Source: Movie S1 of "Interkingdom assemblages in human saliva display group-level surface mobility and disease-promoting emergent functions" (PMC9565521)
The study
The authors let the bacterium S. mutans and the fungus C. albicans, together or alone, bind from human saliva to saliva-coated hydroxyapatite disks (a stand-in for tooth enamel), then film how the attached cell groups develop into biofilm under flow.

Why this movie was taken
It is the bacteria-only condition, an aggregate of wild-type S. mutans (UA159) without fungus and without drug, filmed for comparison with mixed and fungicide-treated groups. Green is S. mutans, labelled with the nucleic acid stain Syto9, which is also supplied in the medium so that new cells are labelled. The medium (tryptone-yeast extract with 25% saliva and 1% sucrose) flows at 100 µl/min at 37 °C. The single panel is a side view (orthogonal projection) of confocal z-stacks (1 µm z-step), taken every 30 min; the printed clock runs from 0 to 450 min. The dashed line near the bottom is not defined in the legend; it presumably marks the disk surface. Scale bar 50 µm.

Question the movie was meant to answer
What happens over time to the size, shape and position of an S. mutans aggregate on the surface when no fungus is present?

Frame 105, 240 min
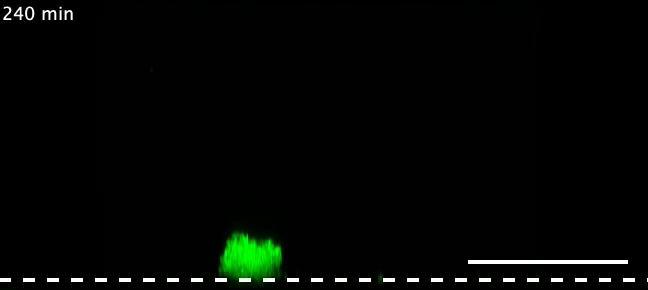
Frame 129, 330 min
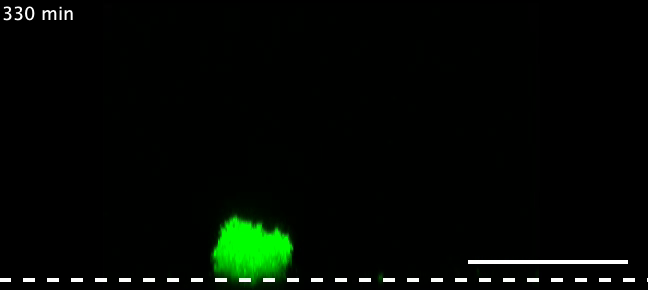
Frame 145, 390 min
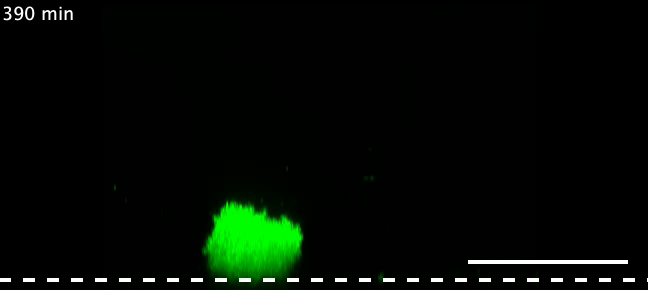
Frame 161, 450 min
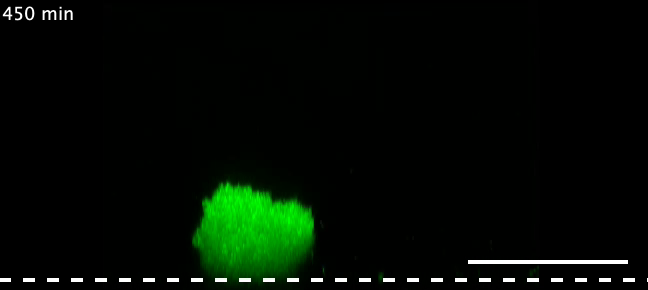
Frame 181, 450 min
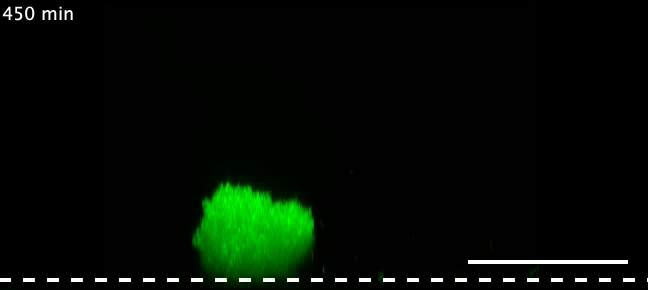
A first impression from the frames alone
Syto9 signal falls while the colony keeps expanding. Seen: the core is saturated at 330 min. The base is darker by 390 min, dimming climbs through the body at 420 min, and at 450 min even the region near the top is no longer saturated. Over the same period width goes from about 26 to 38 µm and height from 20.5 to 31 µm, while the isolated spot does not dim over the last hour. Light loss through thickness can explain a dark base but not a fainter top. Inference: the dye may be used up by the growing biomass, cells may be spaced apart by unlabelled glucan, nucleic acid per cell may fall, or acid may change dye binding. If spacing is the cause, late expansion is partly matrix swelling rather than cell division.

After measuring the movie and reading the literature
Growing bacterial clumps dim, even near top
In three of three films, a growing clump of tooth-decay bacteria first becomes brighter and then fainter with a constantly supplied DNA dye, even just below its top surface, and the films do not show whether dye runs short, cells move apart or the cells change.

What is missing comes first: no movie adds dye, labels glucan or uses a fluorescent protein, and my one indirect test of cause was inconclusive. The dimming is seen; its cause is untested.

The dimming is real in three of three movies, one main cluster each. In S1 the S. mutans cluster brightens for about five hours, clips the display, then dims as it grows. From 330 to 450 min mean brightness falls from 202 to 152 and the clipped fraction from 0.39 to zero, while side area rises from 391 to 889 µm². In S2 the layer 3-6 µm under the upper outline falls from 244 to 163 between 240 and 420 min. In S3, nearly unclipped from 330 min, the profile peak falls from 218 to 142 by 450 min. Total signal still rises; brightness per pixel falls.

The objective looks from above. Overlying biomass can darken the base but not the top few µm.

A change of settings is unlikely in S3. Of five surface patches beside the cluster, none falls as much as the cluster (ratio 0.64); three brighten and two lose about 20% on the brightest-pixel measure. They also grow, so they are imperfect controls, and S1 offers only one faint spot.

Is dye lost per cell, or are cells further apart? Spacing should lower the loss of light per µm in step with brightness. In S3 light loss falls less than brightness in two of four depth windows and equally in two. In S2 the two agree within error in all four. In S1 light loss falls as much or more. This does not separate the two. Growth rate does not separate them either: in S1 it creeps up from 0.49 to 0.62 per hour without a step, while in S3 it drops in the last interval (volumes).

I lean towards dye shortage (40%), since clusters gain signal more slowly than area in three of three movies and a rough diffusion estimate allows it. Dimming of the outermost layer speaks against it. Glucan spacing (30%), changed nucleic acid or acid effects (18%) and bleaching (9%) remain.

The text, Figs 3-5, S11 and methods looked at do not report it; Fig. 4B shows it without comment, and analysis uses binary volumes. The nearest paper opened reports SYTO9 fading over time in non-growing samples. What remains is a repeatable caution: in these films Syto9 brightness should not be read as cell density. Unclipped stacks with a fluorescent protein and extra dye at 400 min would decide.

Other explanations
Cells spaced apart by unlabelled glucan: 30%. Predicts that light loss per µm falls as much as brightness. Slope ratio against brightness ratio across four depth windows: S1 0.62-0.99 against 0.89 (intervals of the difference include zero in 2 windows, slope falls more in 2); S2 0.69-0.98 against 0.87 (zero included in 4 of 4); S3 0.64-0.86 against 0.64 (slope falls less in 2 of 4 windows, equal within error in 2). Thus spacing is compatible in S1 and S2 and partly in S3. S1 growth rate also creeps up from 0.48-0.49 per h (240-270 min) to 0.62 (450 min), which mildly fits swelling; no step marks the start of dimming. In S3 the rate from the volumes in a check is about 0.50-0.57 per h at 300-420 min and 0.37 in the last step, which does not fit late swelling.
Less nucleic acid per cell, or acid changing dye binding: 18%. The late S3 slowing mildly fits; acidic S. mutans microcolonies are published (PMC5015094, not opened); no readout here.
Bleaching: 9%. SYTO9 loss over time is published (PMC4337318). Against: 0 of 5 S3 patches fade as much; 2 of 5 do fade by about 20% on one measure, and new growth could mask bleaching.
Laser, gain or display change: 3%. Same patches against it, S3 only.
Thickness alone: excluded for the top few µm, main cause of the dark base.

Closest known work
Nearest opened: PMC4337318 (passages): SYTO9 signal lost at 4-8% per 5 min in stained S. aureus and P. aeruginosa, read as bleaching. Same: the dye fades with time. Different: no growth, no continuous dye. Left as new: dimming of growing S. mutans clusters under continuous dye, with nearby patches fading less.
PMC7070081 (passages): same group, organism and surface, Syto9 or GFP, growth from binarised volumes; no brightness loss in passages read. PMC5569112 (passages): matrix osmotic swelling expands V. cholerae biofilms; precedent for the spacing rival. PMC13101519 (passages): S. mutans glucan rises sharply at 9-12 h, later than this movie. PMC4243816 (passages): 6 µM SYTO 9 stops E. coli growth; far higher dose. PMC7494787 (passages): species and SYTO 9 staining, no biofilm. Not opened: PMC5015094. PMC12022157 (two-stage expansion of S. mutans biofilm) was not available and could bear on this.

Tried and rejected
My first reading that label falls more than density rested on one S3 window (brightness -36%, light loss -15%). Repeating it in three movies and four windows removed it: S3 supports it in 2 of 4 windows, S2 in none, S1 in none and the reverse in 2. My first patch figures mixed time points; a check replaces them. From 270 min, the a check patch peaks are 103→78, 45→44, 66→84, 89→95 and 39→66. Pooled S3 surface objects seemed to fade (median peak 76→about 50, 240→390 min), but object number and a fixed threshold bias that value. No patch large enough lay right of the cluster. Size or clock as a common trigger fits neither. Slopes before 330 min in S1 and S3 are confounded by clipping and the base.

